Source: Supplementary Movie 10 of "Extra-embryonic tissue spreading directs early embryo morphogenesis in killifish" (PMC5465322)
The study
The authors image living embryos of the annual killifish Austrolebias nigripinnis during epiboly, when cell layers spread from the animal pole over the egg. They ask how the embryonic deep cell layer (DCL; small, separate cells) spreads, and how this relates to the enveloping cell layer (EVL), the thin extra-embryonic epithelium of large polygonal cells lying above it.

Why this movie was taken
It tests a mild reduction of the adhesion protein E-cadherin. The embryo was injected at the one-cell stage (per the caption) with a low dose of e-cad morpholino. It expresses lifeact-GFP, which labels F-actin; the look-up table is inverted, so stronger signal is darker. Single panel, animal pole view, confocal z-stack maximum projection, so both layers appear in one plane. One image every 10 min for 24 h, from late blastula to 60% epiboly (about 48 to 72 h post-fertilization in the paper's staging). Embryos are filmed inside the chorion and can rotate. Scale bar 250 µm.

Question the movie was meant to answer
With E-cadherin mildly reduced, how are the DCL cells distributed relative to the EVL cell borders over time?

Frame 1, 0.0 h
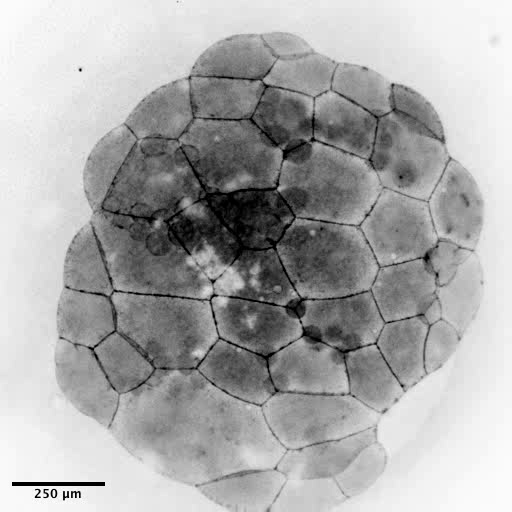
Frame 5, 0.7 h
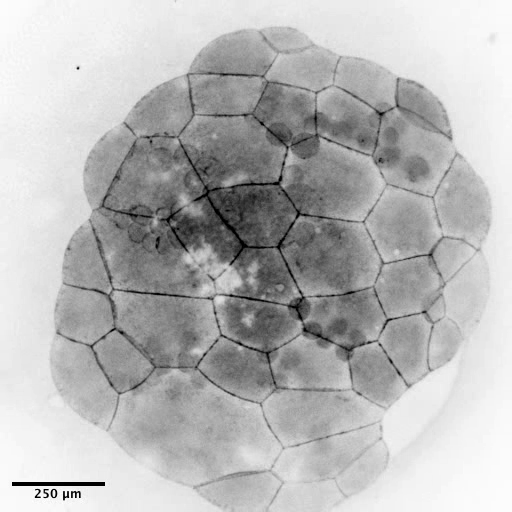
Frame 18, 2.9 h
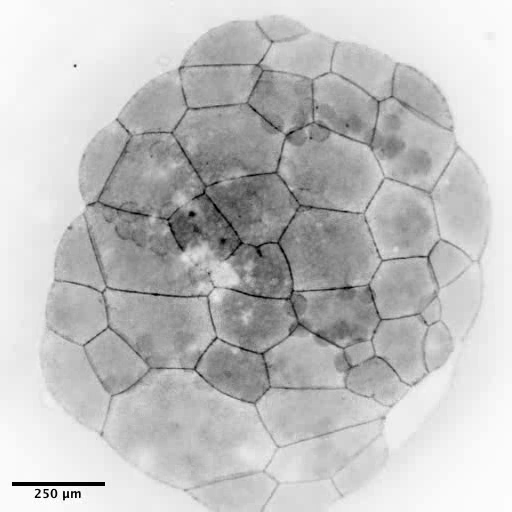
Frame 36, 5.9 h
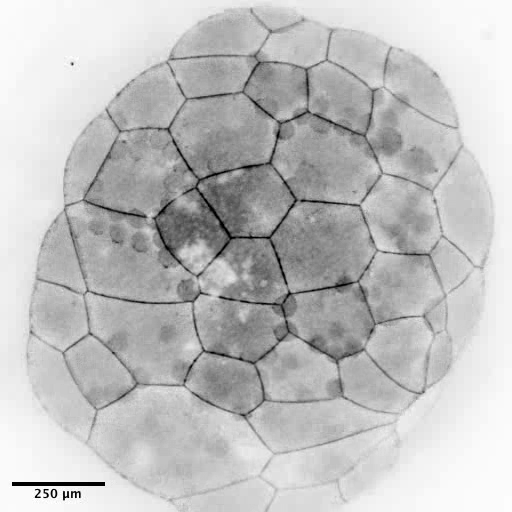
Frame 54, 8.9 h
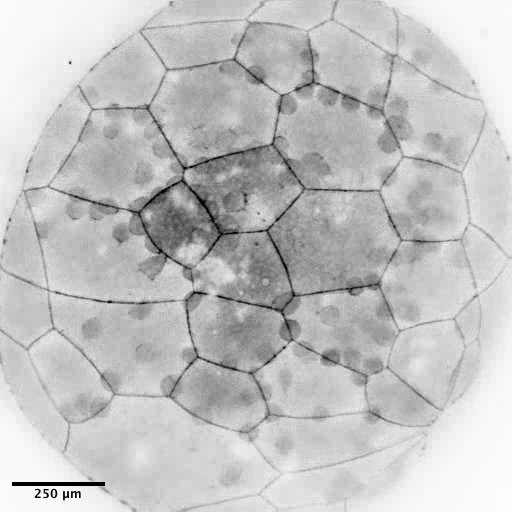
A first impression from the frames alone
Two F-actin flashes about 50 min apart in each EVL cell, with border buckling soon after the second in the central two. The notes record foci in the first central cell at 1.3 h and 2.2 h, in the small cell at 2.0 h and 2.9 h, and in the giant marginal cell at 3.2 h and 4.0-4.2 h. The spacing is about 0.8-1.0 h each time although the cells start at different times. The sheets show the 1.3, 2.0, 2.9 and 4.0 h flashes and the buckled borders at 2.7 h (first cell) and 3.4 h (small cell). A repeated order of flash, pause, flash, buckle suggests a timed programme, not random contraction. Guess: the flashes mark two cell-cycle steps, such as mitotic entry and exit, before a furrow that fails. The background does not mention a double flash. The 10 min sampling could miss other flashes.

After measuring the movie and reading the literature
Actin spots flash an hour before cell contraction
In 14 of 14 tracked cells of the thin outer layer of killifish embryos (11 in a normal embryo, 3 in an E-cadherin-reduced one), a set of actin-probe spots that appears and fades within about 10-20 minutes was followed about an hour later by a brief contraction of the same cell; why is not yet tested.

What could not be tested comes first. No movie carries a nuclear marker, so nuclei and mitosis are inferred. I chose wild-type cells for a visible flash and did not count contractions without one. There is one embryo per condition.

Some EVL cells in this morphant show two sets of actin-probe spots before they contract. Cell A has five spots at frame 9, one or two at 14 and an indented border from 15; small cell B has one at 13, three at 18 and buckling from 19. Giant cell C has about twelve at 20, smaller ones at 25-26, then darkening and shrinkage at 27-28. Spacing is five frames in 3 of 3. But in four other contracting cells (D-G) I found spots only just before contraction and no clear earlier flash. The double flash is therefore 3 of 7, not 'each EVL cell', and contraction is not limited to the central two cells.

The first flash and its delay repeat in the wild-type Movie 1, where eight or more round spots can appear across a cell in one frame and be gone in the next. All 11 chosen cells contracted 5-7 frames later, mean 62 min, s.d. 6 min; 20,000 random draws never fell below 14 min. Two of the eleven contractions are weak. The three morphant cells gave 6, 6 and 7 frames. So this link is not an E-cadherin effect. The second flash repeats poorly: 7 of 11 wild-type cells rise above their own baseline, mostly marginally, and only one strongly. Movie 7 goes against a discrete flash: none in its three contracting cells, which show star-like foci lasting several frames.

My reading is one synchronous mitosis in a multinucleate cell that ends in failed cytokinesis, with spots at nuclei near mitotic entry. Spot size is near that of killifish EVL nuclei and some cells darken after the flash. A zebrafish study shows actin probes peaking in nuclei at envelope breakdown, EVL included, though reduced later in development. The hour-long delay and the abrupt onset fit less well. The first reader's 'entry and exit' guess is plausible for the first flash and untested for the second.

The source paper already names the contractions as failed cytokinesis. In the passages, Fig. 2, Fig. 10 and supplementary legends I read, it does not describe the spots or the delay; supplementary images were not opened. I call it a new case of a known kind. A histone marker filmed every 30-60 s in uninjected embryos would settle it.

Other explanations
1. Random contraction or actin pulses unrelated to the flash: about 5%. Against: lag s.d. 0.6 frames in 11 WT cells versus 1.45 or more in 20,000 random draws. Limit: uniform null, cells chosen by flash.
2. Morpholino effect: about 3% for flash and contraction (11 WT cells show both). Open for the second flash: strong in 3/3 morphant cells, above 12 in 1/11 WT cells; one embryo each, different noise and phase, so not claimed.
3. Artefact (spliced frame, gain jump, compression): about 3%. Against: spots confined to single EVL cells at different times, in two movies. Compression blocks are visible in cell C.
4. Deep cells dividing or blebbing below: about 5%. Against: whole-cell synchrony within one EVL outline; depth cannot be read from a maximum projection.
5. Cortical actin structures timed by mitosis, not nuclear: about 25% for the first flash, about 50% for the later foci. For: star-like clusters in Movie 7.
6. Both flashes are separate mitoses: under 5%; one contraction follows each pair in 3/3.

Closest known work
Nearest opened: PMC10214854 (passages): early zebrafish; UtrCH and LifeAct accumulate in nuclei, with an actin peak near envelope breakdown, EVL included at the 512-cell stage; reduced after the 1000-cell stage. Same: actin probe in fish nuclei peaking at mitotic entry. Differs, and left as new if the spots are nuclear: many spots per cell at once, appearing abruptly, with a fixed hour to a failed cytokinesis.
PMC5465322 (source, opened in passages): same contractions; not the preceding spots or timing.
PMC6842169 (opened, passages): N. furzeri EVL nuclei 22-27 µm, non-cycling at later stages; no actin.
Not opened, abstracts in search results only: PMC7028370 (F-actin shell ruptures starfish oocyte nuclear envelope; meiosis); PMC7349700 and PMC11099102 (multinucleate Dictyostelium, actin proteins at asters, furrows between them; division completes).

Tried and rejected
Automatic whole-embryo focus detection recovered the visible f9, f18, f20 and f25 events but gave many false hits on moving borders and deep cells; not used for counts. First WT tracks were off-centre and re-centred. Darkness was replaced by optical-flow divergence as the contraction measure; frames 0 to +2 were excluded because spots distort the flow. Late-movie blob counts rise with deep cells and movement and do not show when flashes stop. The Movie 1 scale bar crosses the panel edge, so no micrometre size is given there. Not run: flash-free WT contraction count, contraction measure in unflashed cells, nuclear co-label (impossible here).

